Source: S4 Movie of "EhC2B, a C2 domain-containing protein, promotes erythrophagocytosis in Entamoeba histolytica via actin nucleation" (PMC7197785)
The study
The authors study EhC2B, a protein with a C2 domain (a type of domain that often binds calcium and lipids), in the parasitic amoeba Entamoeba histolytica. They ask where it sits in the cell and whether it has any part in the uptake of red blood cells and in the behaviour of the actin cytoskeleton.

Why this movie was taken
It follows the protein in live amoebae given red blood cells, after imaging of fixed cells. Trophozoites (the motile, feeding form; strain HM1:IMSS) stably express GFP-tagged EhC2B (green). They were mixed with washed red blood cells for 2 minutes and imaged at once on an inverted confocal microscope (60x oil objective). It is a single panel, with green fluorescence laid over a grey transmitted-light image; no dye is mentioned for the red blood cells in this movie. Scale bar 5 µm. There are 100 frames; no clock is printed and the frame interval is not stated.

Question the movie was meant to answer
Where is GFP-EhC2B in a living amoeba in the presence of red blood cells, and does its distribution change over time?

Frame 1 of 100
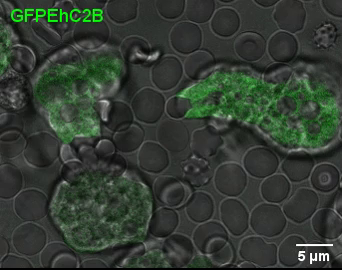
Entamoeba trophozoites crawl by actin-driven protrusion and feed on red cells. From other work, a C2-domain kinase, EhC2PK, binds the membrane where prey attaches when calcium is present, and calcium-binding proteins then assemble a cup that closes into a phagosome (PMC7205191). EhC2B's own C2 domain suggests that it could bind membrane in the same way, so the movie asks whether GFP-EhC2B stays spread out or gathers where amoebae meet red cells or extend their membrane.

The amoebae are already in contact with prey. The elongated trophozoite embraces a red cell between two short prongs at its narrow end, the shape expected of an open phagocytic cup. Just behind the cup base lies a compartment that tapers toward the prey; it may hold a part of this red cell already drawn in, but one frame cannot show that. GFP-EhC2B fills both prongs and is about a quarter brighter there than in the granular body, though the prongs' lack of vacuoles could explain this. Its neighbour has a notched end facing a knot of small, deformed red cells, which also touch the rounder amoeba; attachment or pulling could explain their shape.

GFP-EhC2B occupies the cytoplasm throughout and is excluded from round compartments, probably vacuoles or phagosomes, though one might be a nucleus. Whether any contact becomes uptake remains open.

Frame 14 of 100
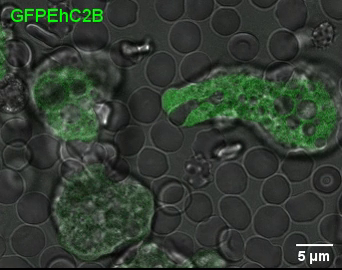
The elongated trophozoite is deepening its cup by extending the two arms around the red cell rather than simply drawing the cell in. The leading arm gains about 2 µm in steps: it creeps forward, stalls, then swells by about 0.7 µm in a single frame into a blunt, clear lobe, with faint arcs behind the advancing edge. This stepping looks more like pressure-driven blebbing than steady actin-driven growth, though actin is unlabelled. The red cell narrows and stretches in the slot between the arms, with its outer end still exposed. Its inner end now points at the tapered compartment behind the cup base through a thin dark neck, so the prey is probably being sucked or squeezed inward through a narrow channel.

GFP-EhC2B fills the leading arm evenly, about a quarter brighter than the granular body, with no rim on the prey-facing membrane; the bright line there is refraction. The near absence of vacuoles in the arm could itself raise the signal.

In the notched amoeba, fluorescent cytoplasm leaves the upper lobe although its outline persists, so the lobe has either drained or moved out of the confocal plane. Its prey-facing edge brightens briefly, partly from refraction, as the notch flattens. The rounder amoeba pushes a short, dimly labelled bulge into the red-cell knot. No uptake is complete.

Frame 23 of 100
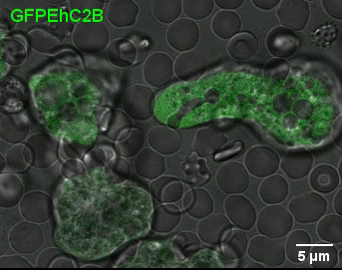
The elongated trophozoite is closing its cup while dividing its prey into parts. The compartment behind the cup base rounds into a sphere about 2 µm across and pulls away from the prey in the slot, leaving only a thin cytoplasmic partition between them. The rest of the red cell lies in the slot as an elongated body, and by the end the slot is pinched near its mouth as well, leaving a small dark outer piece beyond the constriction. Two constrictions at work together suggest contraction of the surrounding cortex, probably actin-myosin driven, but one optical plane cannot show whether either has sealed. The leading lobe holds, then gains about 1 µm late and bulges around the prey. GFP-EhC2B fills both arms and the closing rim, with no ring at either constriction, and small vacuoles now enter the lobe's base, so cytoplasm is following the protrusion.

The previously notched amoeba presses a rounded, GFP-filled tip against the red-cell knot. It also sends out a small, vacuole-free bulge on the far side, strongly filled with GFP-EhC2B, so bright filling is not confined to prey contacts. The rounder amoeba keeps its dim bulge without visible uptake.

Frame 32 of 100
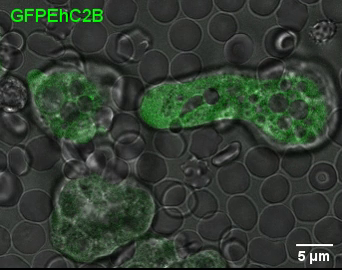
The elongated trophozoite has closed its cup: GFP-EhC2B-filled cytoplasm now separates an enclosed elongated compartment from a small dark piece left at the cell's edge, although a connection could persist outside this plane. Inside, the elongated compartment begins to shrink from its outer end while the round one deeper in swells by about a quarter in area, their combined size hardly changing. The red cell's contents are therefore probably being squeezed from the outer compartment into the inner one, as if both still belong to one stretched prey. GFP-EhC2B forms no distinct ring on either.

The leading lobe stalls, then advances nearly 2 µm past the closure site, so the cell has returned to crawling; a clear, GFP-filled zone caps the front with granular cytoplasm behind. The waist narrows, fitting contraction that pushes cytoplasm forward.

The previously notched amoeba extends a thin GFP-positive lip under the adjacent red cell, which changes from stretched to rounder, perhaps the start of a new cup. A compact GFP-EhC2B spot settles on a vacuole border near this flank, about twice as bright as its surroundings and not due to refraction; it could be recruitment to one vacuole or an aggregate of the tagged protein. The far-side bulge grows, still filled with GFP-EhC2B. The rounder amoeba's dim bulge flattens without visible uptake.

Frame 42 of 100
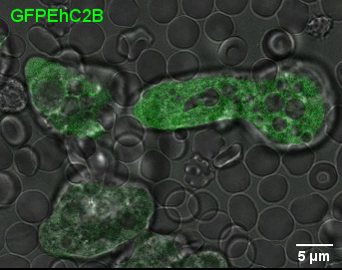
The elongated trophozoite has left a piece of its prey outside and is emptying the rest into one phagosome. The dark remnant now lies just outside its edge, while inside, the elongated compartment keeps shrinking against the round one, which grows from about 4.3 to 5.1 µm² in section. One loses roughly what the other gains, so transfer of contents fits better than independent shape change or focus. Squeezing by the cytoplasm around the smaller part could drive it, but force is not reported here. A paler vacuole appears on the round compartment's other side and stays distinct. GFP-EhC2B forms no lasting ring around any of them. The front steps forward by about 1 µm, holds, then becomes more pointed, so crawling continues.

The previously notched amoeba rapidly inflates its far-side bulge, pauses, then extends it again, a stepwise advance resembling the pressure-driven blebs known in this species (PMC11302856). GFP-EhC2B fills this vacuole-poor lobe, away from the prey cup. The opposite lip first swells under its red cell, then shrinks back, so the possible new cup has stalled. The GFP-EhC2B spot nearby persists unchanged.

The rounder amoeba pushes out a dim lobe away from the red-cell knot and draws back slightly at that contact, favouring movement over uptake.

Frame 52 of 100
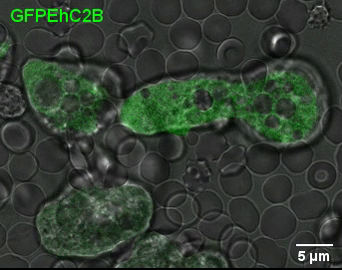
The elongated trophozoite finishes gathering its meal into a single round phagosome. The elongated compartment drains away and is gone by about frame 51, while the round one swells to about 6.4 µm² in section. Through frame 47 their combined area stays almost constant at about 8.5 µm², strong evidence that contents moved from one into the other rather than leaving the focal plane; the last trace is too small to follow. The phagosome carries no clear GFP-EhC2B coat. The dark remnant, about half as wide as neighbouring red cells, shifts away by about 1.5 µm. The amoeba has thus probably swallowed most of the red cell and pinched off the rest.

The front advances by what looks like a bleb, gaining most of about 1.7 µm early as a clear GFP-EhC2B-filled cap bounded behind by a faint arc. The arc probably marks the old cortex, left behind when pressure pushed the membrane off it, and fades as granular cytoplasm moves in. A smaller GFP-filled bulge grows from the flank at the closure site and persists, perhaps helping to push the remnant away.

In the previously notched amoeba, the bright patch facing prey, partly refraction, dims as its lip withdraws slightly, so that attempt remains stalled.

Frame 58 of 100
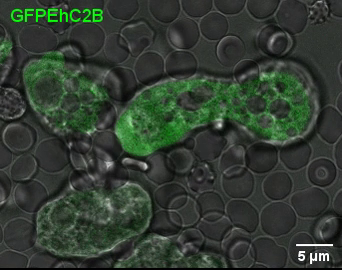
The elongated trophozoite turns by pressure-driven blebbing. Its small flank bulge and the underside of its front are overtaken in about one frame by a broad, clear lobe, roughly 2 µm deep. The lobe then advances slowly while granular cytoplasm stays behind a sharp boundary, probably the old cortex. Late on, a second clear cap swells at the tip, backed by its own bright arc. GFP-EhC2B fills both at once, and the first lobe is about 1.4 times as bright as the adjoining granular cytoplasm, with no distinct membrane rim. Flow plus lack of organelles could explain this; selective recruitment is not shown. The rear draws in about 1 µm, so contraction there may supply pressure. A red cell at the new front now stands on edge, probably pushed, not engulfed.

The dark phagosome is pressed against the paler vacuole on the side away from the front, so the two together look elongated; the compartment that drained into it does not return. No clear GFP-EhC2B coat marks either.

The previously notched amoeba also bursts out a small GFP-filled bleb at its far end, which persists beside a red cell.

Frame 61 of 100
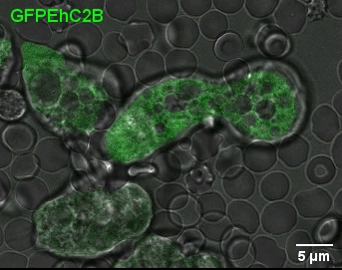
The elongated trophozoite turns its bleb into whole-cell movement. Its front gains about 1.3 µm and its rear draws in by almost 2 µm, so the rear, probably contracting, now keeps pace with the front. Granular cytoplasm pours into the clear lobe, blurring the boundary kept by the old cortex. As the granules mix in, the sharp contrast in GFP-EhC2B within the front softens, which favours flow and organelle exclusion over stable recruitment, although the front as a whole stays about a quarter brighter than the body. The edge-on red cell slides about 1 µm aside, so it was pushed, not engulfed. Another red cell at the waist travels with the amoeba and is therefore probably adhering; a small bright spot appears beside it, but refraction could explain it. The dark phagosome rides forward beside the paler vacuole, still without a GFP-EhC2B coat.

The previously notched amoeba expands its far-end bleb: it first spreads across the shoulder, then extends by over 1 µm into a pointed corner. GFP-EhC2B fills this lobe while the large vacuoles stay behind. Neither this cell nor the rounder amoeba shows uptake.

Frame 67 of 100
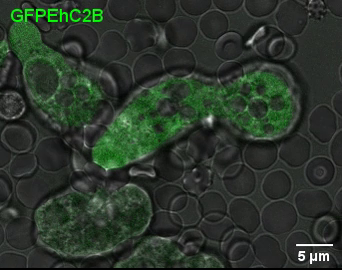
The elongated trophozoite pushes its front about 2 µm into the red-cell knot over four or five frames, then stops as it meets the packed prey. GFP-EhC2B again fills an organelle-poor cap at the tip, about a quarter brighter than the body, while the granular cytoplasm lags. The leading edge now has shallow facets meeting at a small, bright cusp between red cells. The cusp is bright only in transmitted light, so it marks membrane squeezed or caught there, not a concentration of GFP-EhC2B. This could be early cup formation, but no prey is enclosed. The rear follows by only about 0.5 µm, so the cell lengthens. The dark phagosome moves forward and separates from the paler vacuole, so the two had touched without fusing; another vacuole comes up against its other side. No clear GFP-EhC2B coat appears.

The previously notched amoeba turns its far-end corner into a rounded, finger-like lobe, growing about 3 µm with a rapid early burst. GFP-EhC2B fills it evenly while the large compartment stays behind the neck. That compartment's GFP rim looks clearer, perhaps because cytoplasm is squeezed around it. The opposite end draws back slightly from prey, favouring migration over feeding.

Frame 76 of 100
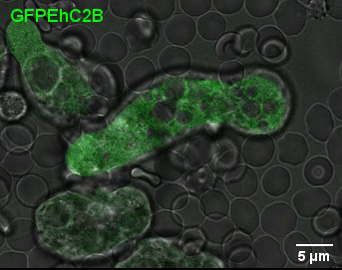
The elongated trophozoite turns away from a possible cup and pushes past its prey. Its front holds almost still until frame 72, then bursts into a rounded, vacuole-poor lobe between red cells, gaining about 3.5 µm at nearly 1 µm per frame. The refractile cusp stays beside the same prey as the tip passes, fitting local adhesion or mere moulding between cells, and no red cell is enclosed, which weakens the early-cup reading. Meanwhile the rear bulb shrinks and draws in by about 1 µm, and the waist widens. Rear contraction is probably driving cytoplasm through the waist into the new lobe.

GFP-EhC2B fills this lobe, brightest on its leading side, again without a lasting membrane rim. The dark phagosome looks rounder but scarcely moves forward and still lacks a distinct coat.

The previously notched amoeba's prey-facing end dims and blurs in GFP-EhC2B and appears to withdraw by over 1 µm, and its small GFP-EhC2B spot fades with it; a focal change could explain all of this. Its far-end lobe advances only slightly, so neither feeding nor much movement is evident.

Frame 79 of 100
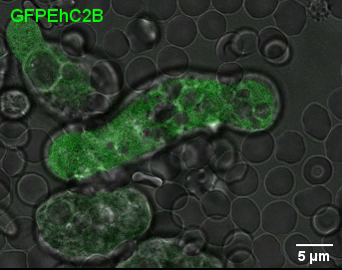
The elongated trophozoite keeps streaming past its prey. Its front gains about 2.5 µm, continuing in even steps of about 0.8 µm per frame, and its rear now draws in about 1.5 µm. Front extension and probable rear contraction thus run together, though the cell still lengthens by about 1 µm. GFP-EhC2B fills the broad, organelle-poor cap without a rim at its leading membrane, and paler granular cytoplasm follows behind. The cap's extra brightness over the body falls from roughly 30% to 15% as organelles begin to enter.

The bright patch on the prey-facing underside stays beside the same red cells as the tip passes, then breaks into several spots. It is bright in transmitted light, and GFP-EhC2B is not raised there, so it fits moulding or transient adhesion between cells but is not evidence of recruitment; no prey is enclosed. The waist red cell also barely moves as the rear slides past, weakening the earlier idea that it is carried along.

The dark phagosome stays nearly in place, so it lags behind the front, still without a clear GFP-EhC2B coat. In the previously notched amoeba, GFP-EhC2B recedes further from the prey-facing end while its outline persists, through drainage or a focal change.

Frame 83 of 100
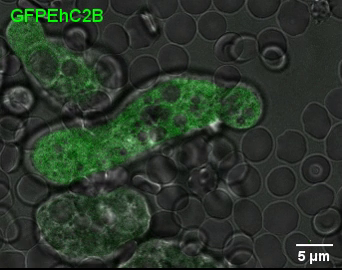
The elongated trophozoite keeps crawling, then stops abruptly. Its front and rear each shift by about 2 µm, almost all in the first three steps, and both nearly halt in the last, so front and rear look well coupled. The rear bulb shrinks behind a tight neck that stays almost fixed beside the same red cells; contraction there is probably squeezing cytoplasm forward, though confinement by prey could also shape it. Small vacuoles mix into the front cap, and its GFP-EhC2B falls to the level of the body behind, again arguing against stable recruitment. The refractile spots on the front's prey-facing underside fade without uptake. The dark phagosome moves forward about 1 µm, and a paler vacuole that lay apart comes to rest against it, giving a two-lobed outline; this docking could precede fusion. Neither has a GFP-EhC2B coat.

In the previously notched amoeba, GFP-EhC2B sharpens again toward the prey-facing edge and a small spot reappears close to where it lay before. The earlier recession was therefore reversible and probably mostly focus, rather than a lasting withdrawal. Contact may be renewing, but no cup is visible.

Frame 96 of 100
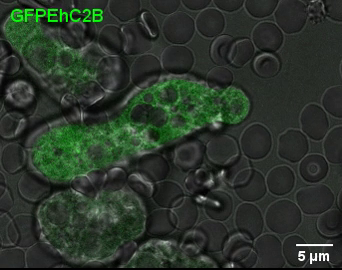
The elongated trophozoite has stopped advancing but keeps retracting its rear. Its front stays in place against the packed red cells, while the rear bulb shrinks steadily and draws in by about 1.5 µm, shortening the cell. Rear contraction, probably actin-myosin driven, therefore continues without matching extension. More small vacuoles and granular cytoplasm enter the front, and a larger round organelle, a vacuole or possibly the nucleus, appears behind it. GFP-EhC2B is now equal in front and body, as expected if its earlier brightness in protrusions came from organelle-free cytoplasm.

The dark phagosome and the vacuole docked against it round up as two lobes pressed together with only a thin partition. They keep this two-lobed outline throughout, so fusion is at most incomplete. Neither has a distinct GFP-EhC2B coat, so if the pair holds the swallowed red-cell material, any recruitment has passed.

The previously notched amoeba's vacuoles blur and its GFP-EhC2B dims, probably a focal change. No amoeba engulfs new prey.

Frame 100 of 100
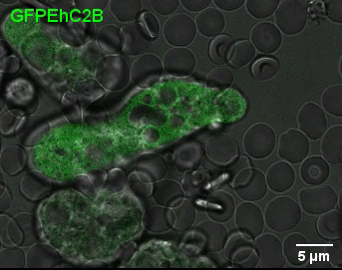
The elongated trophozoite stays stalled, its front still against the packed red cells while its rear bulb draws in by only about 0.5 µm, so the rear retraction is nearly spent. The partition between its two dark compartments becomes indistinct and a pale spot appears inside. This could be the start of fusion, but a smaller vacuole nearby turns from dark to pale and nearby red cells change contrast together, so a focal shift is the simpler explanation. That smaller vacuole shows a slightly clearer GFP-EhC2B rim, perhaps just cytoplasm packed around it; the dark pair still lacks a distinct coat.

A folded red cell beside the rounder amoeba becomes rounder, probably relaxing or tilting, with no uptake.

Across the movie, GFP-EhC2B remains mainly cytoplasmic, filling the cup arms and then each new protrusion before evening out. This places it where actin-driven remodelling is expected, but without a soluble GFP or actin marker, selective recruitment cannot be separated from cytoplasmic flow.

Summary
Entamoeba trophozoites use the same cell cortex to feed and to crawl: actin, known from other work but unlabelled here, pushes membrane around prey, while contraction drives cytoplasm forward. The frame interval is unstated, so times are frame numbers. The elongated trophozoite held a red cell between two arms at frame 1, with a tapered compartment already behind the cup. By frames 16–23 that compartment had rounded up beside the prey in the slot, and the slot's mouth had pinched. By frame 32 the cup had closed, leaving a small dark remnant outside. The outer enclosed part then drained into the round one (frames 26–51), making a single phagosome, and the remnant separated. The cell crawled by clear, bleb-like lobes (frames 52–58) into which granular cytoplasm flowed, streamed on at about 0.8 µm per frame (frames 73–82), then stalled while its rear still shrank (frames 83–100). The previously notched amoeba failed to complete a cup and extended a far-end lobe instead. The rounder amoeba showed no uptake. GFP-EhC2B stayed cytoplasmic.

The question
The movie answers partly. GFP-EhC2B lies throughout the cytoplasm and is excluded from vacuoles. Its distribution does change: it fills the cup arms and each clear lobe about 1.2–1.4 times as brightly as the granular body, then evens out as organelles enter (ratio about 1.0 by frame 83). It forms no rim at the cup membrane, no ring at the constrictions and no lasting coat on the phagosome. The bright line along the cup arm and the cusp and spots at later prey contacts (frames 64–79) belong to transmitted light, not GFP. One exception is a compact GFP spot on a vacuole border in the previously notched amoeba (about frames 22–72). In the paper's movie without red cells (S1), similar bright caps form, so prey is not needed; in a FRAP movie (S5), a bleached lobe refills from about 0.3 to 0.6 of the body's signal within 30 frames, so much of the protein is mobile. Without soluble GFP, an actin marker or z-stacks, selective recruitment is not shown. Only one uptake was captured, and any role in it is untested.

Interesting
1. The elongated trophozoite probably swallowed most of a red cell and pinched off the rest. The outer compartment shrank as the inner grew, with their combined area constant at about 8.5 µm² (frames 20–47), and the remnant was half as wide as a neighbouring red cell. This could mean that the cortex squeezes prey through a narrow channel and cuts it at the mouth. Other work finds narrow tunnels when amoebae nibble live human cells (PMC5524646) and myosin IB and EhCaBP3 in red-cell phagosome scission (PMC3531509). Confidence is high for the transfer, moderate for the cut. Membrane-labelled red cells, a haemoglobin signal and fast z-stacks would test it.

2. Lobes advanced in bursts, with a faint arc left behind (frames 14, 44–52 and 55–58), suggesting that pressure detaches membrane from the old cortex, even in the feeding arm. Confidence is moderate to high for blebbing, low for any EhC2B role. An actin marker, soluble red protein for ratio imaging, and myosin inhibition or EhC2B knockdown would separate flow from recruitment.

3. The rear kept shrinking after the front stalled (frames 83–100), behind a neck beside the same red cells. Front and rear may be controlled separately, or prey may anchor the neck. Confidence is high for the shrinkage, low for the cause. Myosin imaging, and crawling with and without red cells, would test it.

